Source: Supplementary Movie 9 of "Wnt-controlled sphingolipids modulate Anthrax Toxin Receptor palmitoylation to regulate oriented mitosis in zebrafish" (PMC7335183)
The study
The authors measure lipids in zebrafish embryos, interfere with sphingolipid synthesis, and film dividing dorsal epiblast cells during gastrulation to test whether sphingolipids play a part in how divisions are oriented.

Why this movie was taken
It belongs to a set comparing sptlc1 wild-type, heterozygous and homozygous mutant embryos, control morphants and sptlc1 morphants. From its place in the set this is most likely an sptlc1 morphant (morpholino knockdown of a subunit of serine palmitoyltransferase, the first enzyme of de novo sphingolipid synthesis); the file itself carries no label. Single panel, grey: the H2A.F/Z:GFP transgene marks nuclei and chromosomes. Yellow double-headed arrows are the authors' marks of division axes, read from chromosome separation at anaphase. The animal pole is up, so the animal-vegetal axis is vertical. Live confocal z-stacks from shield stage (about 6 hpf); the methods give 2 min intervals and about 2-3 h of imaging. No clock or scale bar is visible in the frames seen.

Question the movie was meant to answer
How are epiblast cell divisions oriented relative to the animal-vegetal axis in this embryo?

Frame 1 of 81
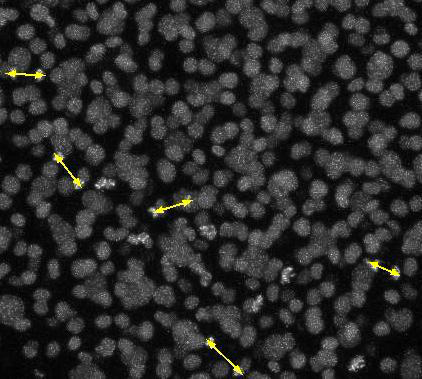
The dorsal epiblast is a sheet of proliferating cells whose divisions normally align with the animal-vegetal axis during zebrafish gastrulation, sending daughters along the direction in which the tissue extends. In earlier work this bias depended on Wnt/planar cell polarity signalling and, downstream, on a cortical cap containing the anthrax receptor Antxr2a, which acts through RhoA and formin to rotate the spindle. Sphingolipids could matter because they help organise receptors in the plasma membrane, so lowering their synthesis, as this embryo's probable sptlc1 knockdown would, tests whether spindles lose that cue.

The epiblast is now cycling asynchronously. Most nuclei are in interphase, with diffuse H2A.F/Z:GFP, while a few cells carry compact, bright chromatin because their histones are packed into condensed mitotic chromosomes. Five cells have separated their chromosome sets and are marked as anaphases; several unmarked mitotic figures have not visibly split. The larger, dimmer patches are probably overlapping nuclei or nuclei of other layers, such as the enveloping layer or yolk syncytium.

Three marked divisions lie nearer to perpendicular to the animal-vegetal axis and two are oblique, so none is closely aligned. That fits weakened orientation, but five divisions cannot establish it.

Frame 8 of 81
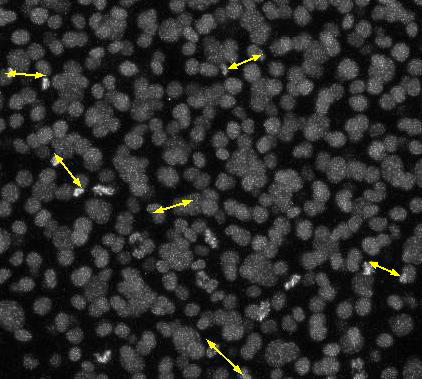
The epiblast keeps dividing asynchronously, and one more anaphase is marked, lying closer to perpendicular than parallel to the animal-vegetal axis. That makes four of six in this class, still too few to judge a bias. At the vegetal edge an unmarked cell also separates its chromosomes: its plate broadens and splits into sets stacked close to the axis, one of them reaching the field border. The five earlier pairs are leaving mitosis unevenly: H2A.F/Z:GFP has dimmed and spread in the central and vegetal-most pairs as their chromatin decondenses, while the other three still hold compact chromosome sets.

Other unmarked cells show spindle position being settled before anaphase. Below the central pair, one cell gathered its chromosomes into an edge-on plate whose spindle pointed about 30° from the axis, held it for several frames, then opened within two frames into a ring of two facing arcs, most likely the start of anaphase. A neighbouring cell has newly formed a steep plate, its spindle pointing roughly 45-60° from the axis. Two cells on the vegetal side hold oblique and steep plates, and the cell beside the upper-left oblique pair keeps a nearly flat one, predicting alignment. Orientations look mixed rather than uniformly misdirected.

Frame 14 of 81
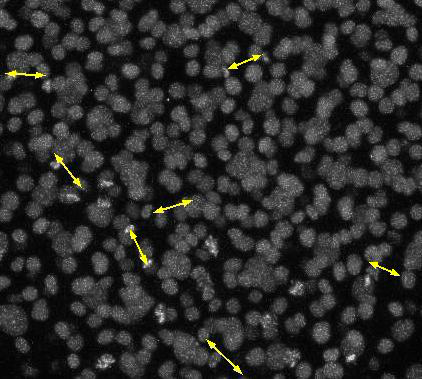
Two cells pass from metaphase to anaphase in this interval, and both divide closer to the animal-vegetal axis than any earlier marked pair. The ring below the central pair separates into two chromosome sets within about one frame and is now marked roughly 25° from that axis, close to the direction its plate had shown, so this spindle kept its metaphase position through anaphase. The flat plate near the upper-left oblique pair followed the same course, broadening and then separating almost along the axis, as predicted, though it is not yet marked.

Anaphase onset is fast, but the wait before it varies: the steep plate beside the new pair has not split. A cell farther vegetal has condensed its chromosomes, and its plate has turned from oblique to nearly vertical, so its spindle is probably rotating toward a perpendicular division. Four of seven marked axes remain nearer perpendicular, so some cells can align, but orientation looks scattered.

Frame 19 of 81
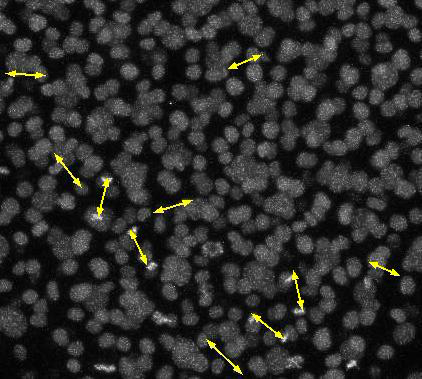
Spindles in this epiblast are still turning before anaphase, and where they settle remains varied. The farther vegetal cell's plate swung from nearly vertical to nearly flat within about two frames and then held there, so its spindle now points about 20° from the animal-vegetal axis. My prediction of a perpendicular division there was premature. Probably cortical forces on astral microtubules are rotating it, so some turning machinery still works. A cell vegetal and lateral to it has tightened loose chromosomes into a flat plate, also predicting alignment.

Three more anaphases are marked. The former flat-plate cell beside the upper-left oblique pair and one cell toward the right both divide about 14° from the axis; the third divides at roughly 52°. The two rightward cells had held edge-on plates for ten frames or more before each broadened and split within one or two frames. The aligned one's plate had pointed its spindle about 45° from the axis, so that spindle seems to have turned toward the axis as anaphase began; the other divided within about 10° of its plate direction. The steep plate has become upright and just opened into a ring, probably early anaphase heading toward a perpendicular division.

Of ten marked axes, three lie within 30°, three at 30-60° and four beyond 60°: still scattered, in a small sample.

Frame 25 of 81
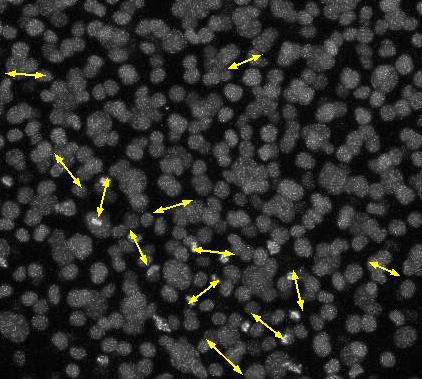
Two more marked cells complete chromosome separation, and neither divides along the animal-vegetal axis. The steep-plate cell's ring splits into two upright crescents within one frame and is marked at about 84°. Its spindle had first pointed roughly 45-60° from the axis, so it turned away from the axis during metaphase. A cell just vegetal to it goes from a faint speckled ring to two sets within one or two frames and is marked at about 52°. Both split as fast as earlier anaphases, so chromosome segregation looks normal even though orientation varies.

The farther vegetal cell still has not split, and its plate has turned from nearly flat to about 45°, so my prediction of alignment was again premature. Its spindle keeps turning without settling, perhaps because cortical anchoring is weak, though normal spindles also rock before anaphase. The flat plate at the vegetal edge divides as it predicted: one chromosome set moves animalward, roughly 20° from the axis, while the other leaves the field, and the pair stays unmarked.

The twelve marked axes now stand at three within 30°, four at 30-60° and five beyond 60°, close to the even spread expected from random planar orientation, although divisions at the vegetal edge are not counted.

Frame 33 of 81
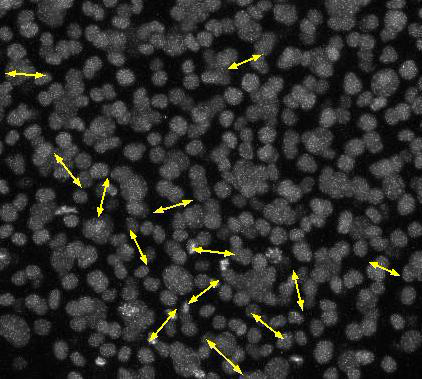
The farther vegetal cell finally divides, obliquely. Its plate rocked around 40° for several frames, opened into a ring, then split within about two frames, giving a marked axis roughly 40° from animal-vegetal. After its large early swing, the spindle therefore hovered about an oblique position and divided there. That could mean the spindle is held by a weak or misplaced cortical cue, or by local cell shape, which this nuclear label cannot distinguish.

At the vegetal edge, toward the lateral side, another unmarked cell takes a tilted plate through a ring to a compact chromosome set that moves animalward, its sister apparently outside the field. Lateral to the upper-left aligned pair, a cell has formed a nearly flat plate, predicting alignment. The cell beside the perpendicular pair has gone from a compact cluster to a speckled ring without splitting, perhaps a plate seen face-on. Mitotic exit is slower than anaphase: the older aligned pairs have largely decondensed, while the perpendicular pair remains compact.

The thirteen marked axes are three within 30°, five at 30-60° and five beyond 60°, so still no alignment bias.

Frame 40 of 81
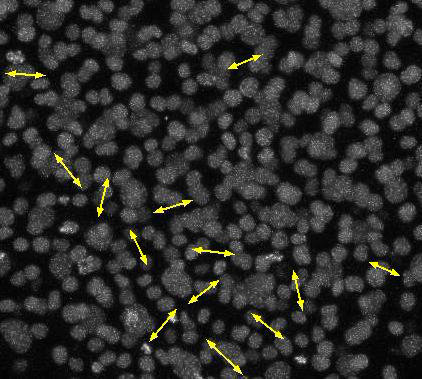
The predicted aligned division now appears to happen: the nearly flat plate lateral to the upper-left aligned pair loses its bar shape, then becomes two compact chromatin masses stacked within about 5° of the animal-vegetal axis. The authors have not marked it, so the thirteen marked axes are unchanged; including it would make four of fourteen within 30°, still no clear bias.

The speckled ring beside the perpendicular pair gathers into an edge-on plate that tilts, then lies nearly flat. The ring was probably prometaphase chromosomes still congressing, and the spindle now points roughly animal-vegetal. A second cell, overlying a large dim nucleus toward the vegetal side, goes from flat plate to steep plate to ring, consistent with its spindle turning in the sheet and then tipping, or with early anaphase.

Two more cells have condensed their chromosomes without forming a clear plate, so entry into mitosis continues. The perpendicular pair has largely decondensed; the latest oblique pair remains compact.

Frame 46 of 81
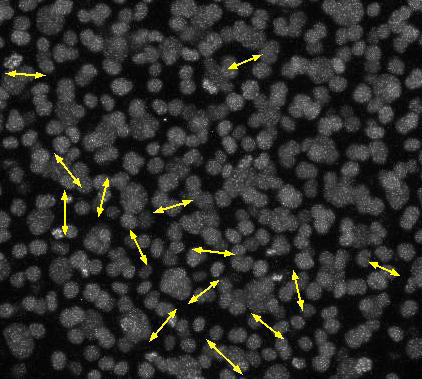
The epiblast produces two divisions close to the animal-vegetal axis. The authors now mark the stacked pair lateral to the upper-left aligned pair as nearly parallel to it, confirming that anaphase. The cell beside the perpendicular pair held a flat plate, tilted, then resolved into two small compact chromosome sets about 10° from the axis. This is probably an anaphase, though still unmarked, and fits the predicted alignment. Its neighbour had divided perpendicular, so nearby cells need not share an orientation.

Mitotic entry continues: a cell below the oblique pair nearest the animal pole now has condensed chromatin, as does one near the vegetal edge. Two earlier prometaphase cells differ in progress, one drawing its loose cluster into a smaller bright mass while the one at the animal-side margin still lacks a clear plate.

The marked axes are four within 30°, five at 30-60° and five beyond 60°. Adding the new pair makes five in each class, so individual cells can align without a detectable bias across this small sample.

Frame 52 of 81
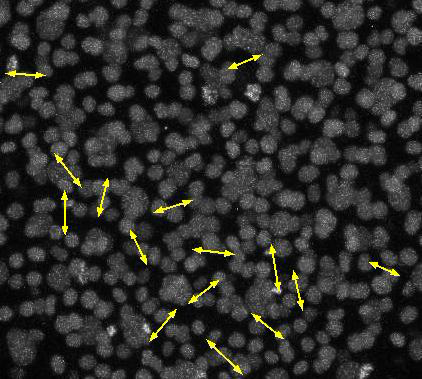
The epiblast adds one division along the animal-vegetal axis and one across it. The authors now mark the pair beside the earlier perpendicular pair, about 9° from the axis, confirming that anaphase. In the cell overlying the large dim nucleus toward the vegetal side, the chromosomes open into two upright crescents within about one frame. The sets keep moving apart at a falling rate over the next five frames, nearly doubling their spacing, and lie nearly perpendicular to the axis. Because this cell stayed rounded for several frames before a split that took only one, the earlier ring was probably a plate tipped toward face-on rather than anaphase; its spindle then came back into the sheet to divide. This pair is still unmarked.

The newest aligned pair beside the upper-left group decondenses, while other cells enter mitosis. A cell near the animal-side oblique pair condenses into a bright cluster, and its neighbour's cluster loosens into speckles without forming a plate. The vegetal-edge cell's chromosomes gather into a tilted mass, but its axis is unclear.

Marked axes stand at five in each class; counting the unmarked pair makes six beyond 60°, still consistent with no alignment bias.

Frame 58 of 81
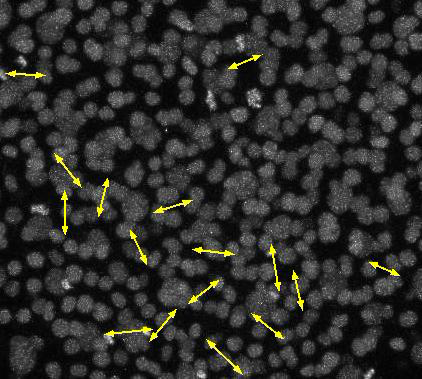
The epiblast adds a perpendicular and an oblique division, so orientations remain mixed. The authors now mark the pair overlying the large dim nucleus at about 85° from the animal-vegetal axis, confirming that anaphase. At the animal-side margin, a condensed cell holds an upright mass for several frames, broadens, then splits within about one frame. Its chromosome sets lie roughly 55° from the axis, though this pair is unmarked and partly hidden by an older arrow.

Two cells now show where their spindles point. The speckled cell below the animal-side oblique pair draws its chromosomes into a steep plate, predicting a nearly perpendicular division, while its neighbour remains a rosette without a clear plate. Beside the upper-left aligned pair, a newly condensed cell forms a nearly flat plate within a few frames, predicting alignment. Either spindle could still turn.

Marked axes are five within 30°, five at 30-60° and six beyond 60°; the unmarked pair would make six in the middle class, still without alignment bias.

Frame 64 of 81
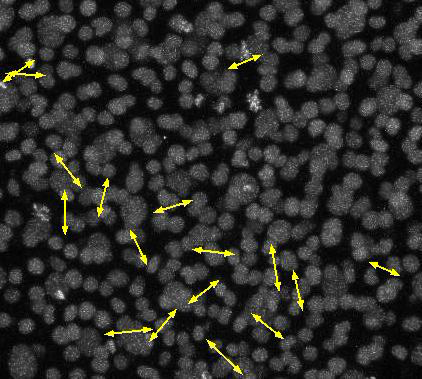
The epiblast sends another division across the animal-vegetal axis. The cell below the animal-side oblique pair holds its steep plate for a few frames, broadens, then separates within one or two frames into two chromosome sets about 73° from the axis. This is close to the predicted perpendicular division, so this spindle kept roughly its metaphase direction, though the pair is still unmarked. The authors now mark the animal-side margin pair at about 55°, confirming that anaphase.

The flat plate beside the upper-left aligned pair tilts and loosens into a speckled rosette without splitting. It may be rotating out of edge-on view or beginning anaphase, so the predicted alignment is now uncertain. The neighbour of the newly divided cell still has a rosette, while another animal-side cell's steep bar has broadened. The vegetal perpendicular pair has largely decondensed.

Marked axes are five within 30°, six at 30-60° and six beyond 60°; the unmarked pair would make seven beyond 60°, still no alignment bias.

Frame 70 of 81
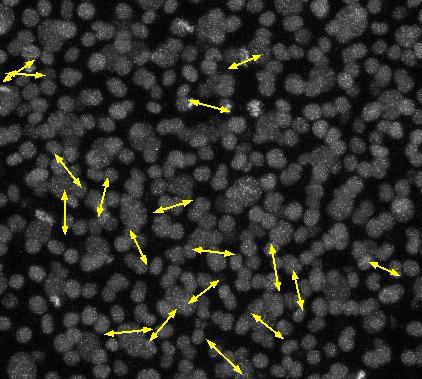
The epiblast completes one marked division across the animal-vegetal axis, while two cells still in metaphase keep moving their spindles. The authors now mark the pair below the animal-side oblique division at about 75°, confirming that anaphase.

Its rosette neighbour finishes congressing: the chromosomes tighten into a plate within about two frames, then round into a speckled cluster. While the plate is edge-on, over about four frames, it turns steadily, carrying its spindle direction from about 50° to about 67° away from the axis. The rounding could be early anaphase or the plate tipping out of edge-on view. Beside the upper-left aligned pair, the rosette reforms a plate without splitting. It was therefore not in anaphase; its spindle probably tipped and returned, and now points about 30° from the axis. Near the animal edge, another cell keeps an oblique plate throughout, so the wait before anaphase still varies widely.

Eighteen marked axes now stand at five within 30°, six at 30-60° and seven beyond 60°, showing no animal-vegetal bias.

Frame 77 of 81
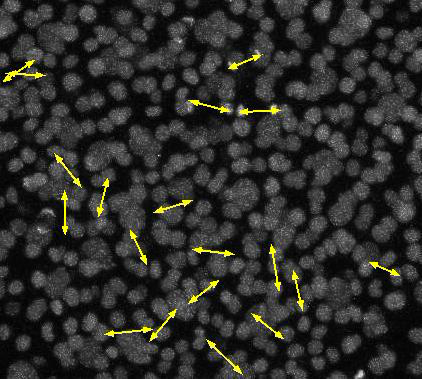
The epiblast completes two divisions across the animal-vegetal axis and probably two nearer to it. The rounded cluster beside the 75° pair was entering anaphase: it split into two chromosome sets within one frame, and these moved apart quickly, then more slowly over several frames. Its axis kept swinging, from about 67° in the last clear plate to about 77° just after the split and 87° as marked, so the spindle's turn away from the axis ran from metaphase on into anaphase. On the animal side, a cell long held in metaphase beneath the old oblique mark also splits, into compact sets about 65° from the axis. It carries no new mark, and the old arrow nearly coincides with it.

The cell beside the upper-left aligned pair holds its tilted plate, opens into a ring, then separates within about one frame into two crescents roughly 20-25° from the axis. The animal-edge cell, after its long metaphase, also appears to split, about 25° from the axis. Both match their plate directions, but neither is marked.

Nineteen marked axes are five within 30°, six at 30-60° and eight beyond 60°; the three unmarked pairs would make seven, six and nine, still showing no alignment bias.

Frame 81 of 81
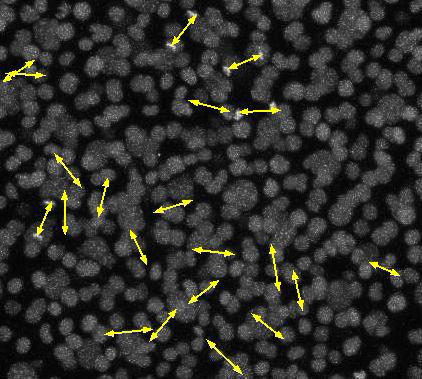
The epiblast ends the movie with two anaphase B-like elongations: both newly split cells push their chromosome sets farther apart, the pair beside the upper-left aligned group widening its spacing by roughly 70%. That pair is now marked about 23° from the animal-vegetal axis, confirming its anaphase. The animal-edge pair swung from about 25° to over 30° as it separated and is marked at about 38°, so it moved from the aligned class to the middle one during anaphase itself.

The 21 marked axes are six within 30°, seven at 30-60° and eight beyond 60°, close to the seven per class expected from random planar orientation. Cells still build spindles and segregate chromosomes; what appears weak is the shared directional cue. That fits sphingolipid loss disturbing cortical receptor organisation, but receptors and cell shape are unseen. Other embryos in this series do keep nearly all their marked divisions within 60° of the axis, but those movies carry no genotype label either.

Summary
The dorsal epiblast is a proliferating sheet in which each cell condenses its chromosomes, congresses them to a plate and separates them along the spindle. In wild-type gastrulae, planar polarity and cortical cues normally bias that axis toward animal-vegetal. Times here assume the stated 2 min interval.

Cells cycled asynchronously throughout, about 160 min. Five anaphases were marked at the start, mostly perpendicular or oblique. By 36 min (frame 19) three of ten marked divisions were close to the animal-vegetal axis, and aligned, oblique and perpendicular divisions kept appearing until 160 min (frame 81). Plates often turned before anaphase: one vegetal cell swung from steep to nearly flat within about two frames, then rocked around 40°, where it divided near 64 min (frame 33). Chromosome separation itself took only one or two frames, the sets then drifted apart for several more, and chromatin decondensed more slowly. Cells therefore built working spindles and segregated chromosomes, while the direction they shared appeared weak.

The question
The marked divisions show no detectable alignment with the animal-vegetal axis. Frame 81 holds the full record of 21: six within 30°, seven at 30-60° and eight beyond 60°, with a mean near 49°, where random planar orientation predicts seven per class and 45°. Frames 19 and 46 show the same scatter building up. One further division, hidden under an old mark from frame 75, lies at about 65°. At least three vegetal-edge divisions (frames 8, 22-24 and 30-31) are unmarked because a daughter set leaves the field; two of them are clearly close to the axis and the third probably is. Counting all four gives about nine, seven and nine, so the scatter stands.

The movie answers orientation in this embryo fairly clearly, within a small sample viewed in projection. Companion movies give a comparison: in Movies 5 and 6 about 37 marks each average near 20-23°, with none beyond 60°, while Movie 7 is scattered like this one (30 marks, mean about 45°). Movies 5 and 8 show the same field, so they are not independent embryos. The sphingolipid question is answered only partly, because genotypes are inferred from the order of the set.

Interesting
1. Mitosis is long but probably not prolonged here. Cells took about 18-22 frames from condensation to separation (for example the animal-edge cell, frames 58-76, and the rosette neighbour, 49-71), about 40 min if the interval is right. Five legible mitoses in the aligned companion movies took about as long. This argues against a checkpoint delay explaining the scatter. Confidence is moderate; time many mitoses in labelled genotypes.

2. Spindles turned late, in both directions. One cell's plate pointed about 45° from the axis, yet it separated at about 14° (frames 14-17). Another turned from about 50° to 67° in metaphase and was marked at 87° (frames 66-77). Rotation therefore still occurs, and what seems lost is its common target; loose cortical capture or cell shape could steer it. Confidence is moderate, since tilt can mimic turning; track spindle poles in 3D with membrane and Antxr2a labels.

3. Marked divisions were sparse in one lateral third of the field, with two of 21 there (frame 81), although unmarked divisions occurred at its vegetal edge. Proliferation may be regional, or the epiblast may leave the imaged depth. Leaving out cells that divide across the vegetal border also selectively loses aligned divisions. Confidence is low; map phospho-histone H3 across whole embryos and score a larger field.

